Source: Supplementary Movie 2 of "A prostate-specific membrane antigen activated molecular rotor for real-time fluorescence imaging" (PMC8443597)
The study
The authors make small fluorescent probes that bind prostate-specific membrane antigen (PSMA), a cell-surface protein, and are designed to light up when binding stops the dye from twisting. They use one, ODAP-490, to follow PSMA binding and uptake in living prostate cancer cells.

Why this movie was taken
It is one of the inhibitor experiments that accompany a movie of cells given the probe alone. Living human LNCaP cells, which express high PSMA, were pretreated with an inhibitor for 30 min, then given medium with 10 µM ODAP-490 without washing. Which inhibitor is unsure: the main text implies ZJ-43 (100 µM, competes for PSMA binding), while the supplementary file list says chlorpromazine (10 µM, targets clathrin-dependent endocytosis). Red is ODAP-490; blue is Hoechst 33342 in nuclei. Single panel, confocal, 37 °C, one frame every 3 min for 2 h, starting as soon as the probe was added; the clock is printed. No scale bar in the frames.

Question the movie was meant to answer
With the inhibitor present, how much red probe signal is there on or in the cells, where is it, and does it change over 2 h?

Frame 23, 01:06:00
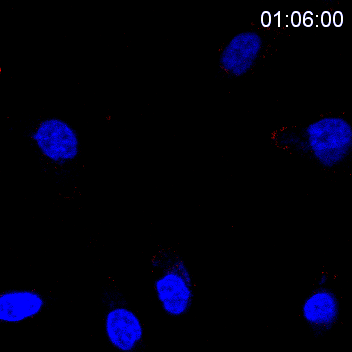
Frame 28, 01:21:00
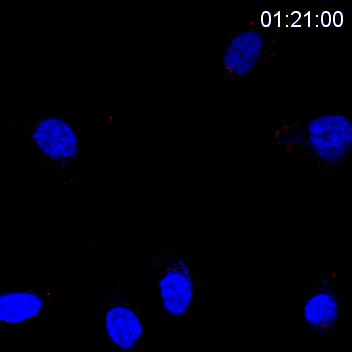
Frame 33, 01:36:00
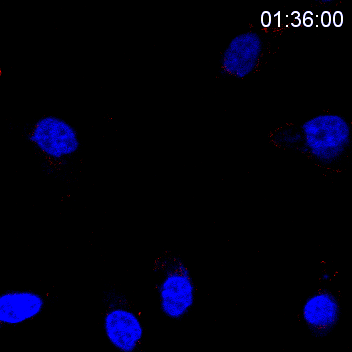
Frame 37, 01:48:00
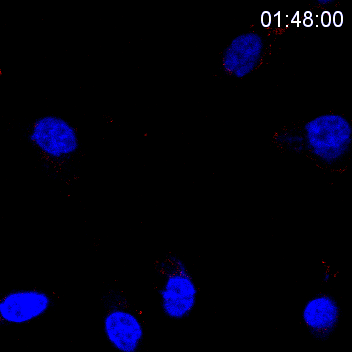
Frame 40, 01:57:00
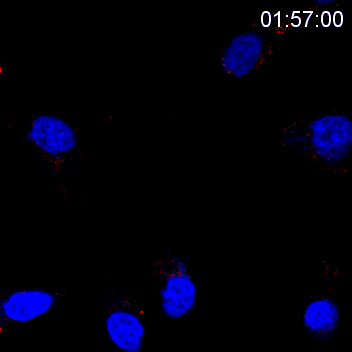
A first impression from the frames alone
Probe collects beside nuclei in several cells although an inhibitor is present. Frames: puncta are mostly distant from nuclei in the first 50 min. From about 66 min loose groups recur beside several nuclei, and they are fullest at 111-117 min. The notes put the juxtanuclear probe-positive area at five- to sixfold its 36-min value, while the outer area about halves. Established: internalized PSMA passes into endosomes, which often cluster near the nucleus. Inference: a small pool escapes the inhibitor and enters with a lag of about an hour. Alternatives are a non-clathrin route, fluid-phase uptake of probe, or membrane lying over the nucleus. The lag could reflect gradual loss of the inhibitor's effect or the time needed to cross a detection threshold.

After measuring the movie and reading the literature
Blocked probe still slowly gathers beside cell nuclei
In one movie of prostate cancer cells given a drug that competes for the probe's target, a little red probe still built up in dots beside the nucleus in five of seven cells over two hours; the paper already plots this small leftover signal, and how the probe gets there, and whether it is truly delayed, were not tested.

What could not be tested comes first: there is one ZJ-43 movie, in one plane, with no organelle marker, PSMA-null cells or probe-free imaging. The route of the probe is therefore inference.

What is seen: red dots collect beside the nucleus in five of seven cells. The right-hand cell rises only at a low threshold and the bottom-right cell does not rise at any. Near-nuclear red goes from 9-40 pixels per frame in the first hour to 103-127 in the last three probe frames. The five risers stay the same at three thresholds and without those frames, and the same rings on empty field stay near zero.

Corrections. The fivefold to sixfold gain starts from a trough; against the 9-min peak it is about threefold. The outer loss belongs to one cell, so the same probe moving inward is not shown. The final frame is out of order, matching frame 1 better than frame 40, and is probably the pre-probe image.

The cell layout shows that this is the paper's ZJ-43 experiment and Movie 3 the chlorpromazine one; the supplementary list swaps the names. The question is thus leak past a competitor for PSMA binding, not escape from a clathrin block. Near-nuclear filling is seen in seven of seven uninhibited cells, and in three of six usable cells in Movie 3.

Leak would be ordinary. The probe's IC50 is 0.1 nM, inhibitors of this class are quoted at 1-5 nM, so a tenfold excess of competitor need not hold. This is a plausibility argument. PSMA-negative PC3 cells have a nonzero score, although their images look almost black, so uptake without PSMA remains open.

The one-hour lag is undecided. Cutting the uninhibited movie down to this movie's end signal gives a similar half-rise, 87 against 84 min. But that cut is extreme and misses the early shape, and at equal cuts the inhibited movie stays 27-36 min later. A real slowing may exist.

The nearest paper is the source: Fig. 3g plots the slow ZJ-43 rise and Fig. 3f shows near-nuclear dots in this field. The text reports only a 15-fold reduction. Another probe was negligible after blocking at one time point, and internalised PSMA is known in endosomes. What is left is a change of location over time in five of seven cells of one movie. Verdict: real, small, mostly already plotted; ordinary endocytosis is likeliest, route unknown. Z-stacks, PSMA-null LNCaP and a probe-free control would decide.

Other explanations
1. PSMA-independent or fluid-phase uptake (about 30%, part of the 70%). For: PC3 scores about 4.4 against 19 A.U. in LNCaP (Fig. 3c), nonzero in Supp. Fig. 8. Against: PC3 images in Fig. 3b look almost black, so its score may be largely background; no time course. Not testable without PSMA-null LNCaP.
2. Membrane above or below the nucleus, or cells drawing in (about 18%). For: single plane; cytoplasmic haze of the lower-middle cell shortens. Against: nuclear area and sharpness nearly constant, which does not test cytoplasmic shape. Needs z-stacks.
3. Autofluorescence induced by imaging, or dye trapped in acidic vesicles without endocytosis (about 10%). Hoechst bleed-through alone is unlikely: blue haze precedes the red. Light effects are untested.
4. Noise, drift or focus (about 2%). Against: blank rings stay at 0.02-0.1 per mille.
5. Escape from a clathrin inhibitor. Largely removed by the figure match.

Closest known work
Nearest: PMC8443597 (opened, source). Same cells, probe and this very field; plots the small ZJ-43 rise and shows near-nuclear dots at 2 h. Left as new: only the shift in location over time, in 5 of 7 cells of 1 movie.
PMC8810462 (opened): PSMA-FITC in LNCaP after 30-min 2-PMPA, negligible at 60 min in blocked LNCaP and PC3; one fixed, washed time point, no time course.
PMC3686812 (opened): PSMA in LNCaP internalises by clathrin-coated pits into endosomes, with recycling endosomes cited; same likely destination, but antibody cross-linking and no competitor.
PMC12196187 (opened): PSMA-914, negligible PC3 signal; no blocked live time course.
PMC2517065 (opened): only for the 1-5 nM potency of this inhibitor class.
PMC6354225, PMC9099975: listings only, not opened.

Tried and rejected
Frame-41 loss of red as biology: rejected, frame out of order. Outer-to-inner transfer in general: rejected, outer loss is the right cell alone. Noise: rejected by blank rings. Escape from chlorpromazine: set aside by the field match. My own first view that the lag is mainly thresholding: withdrawn; matched-end cuts support it, equal cuts and early shape oppose it. Movie 3 tracking: one of seven cells mistracked, left out. Literature searches found no closer blocked time course; a check returned nothing useful.

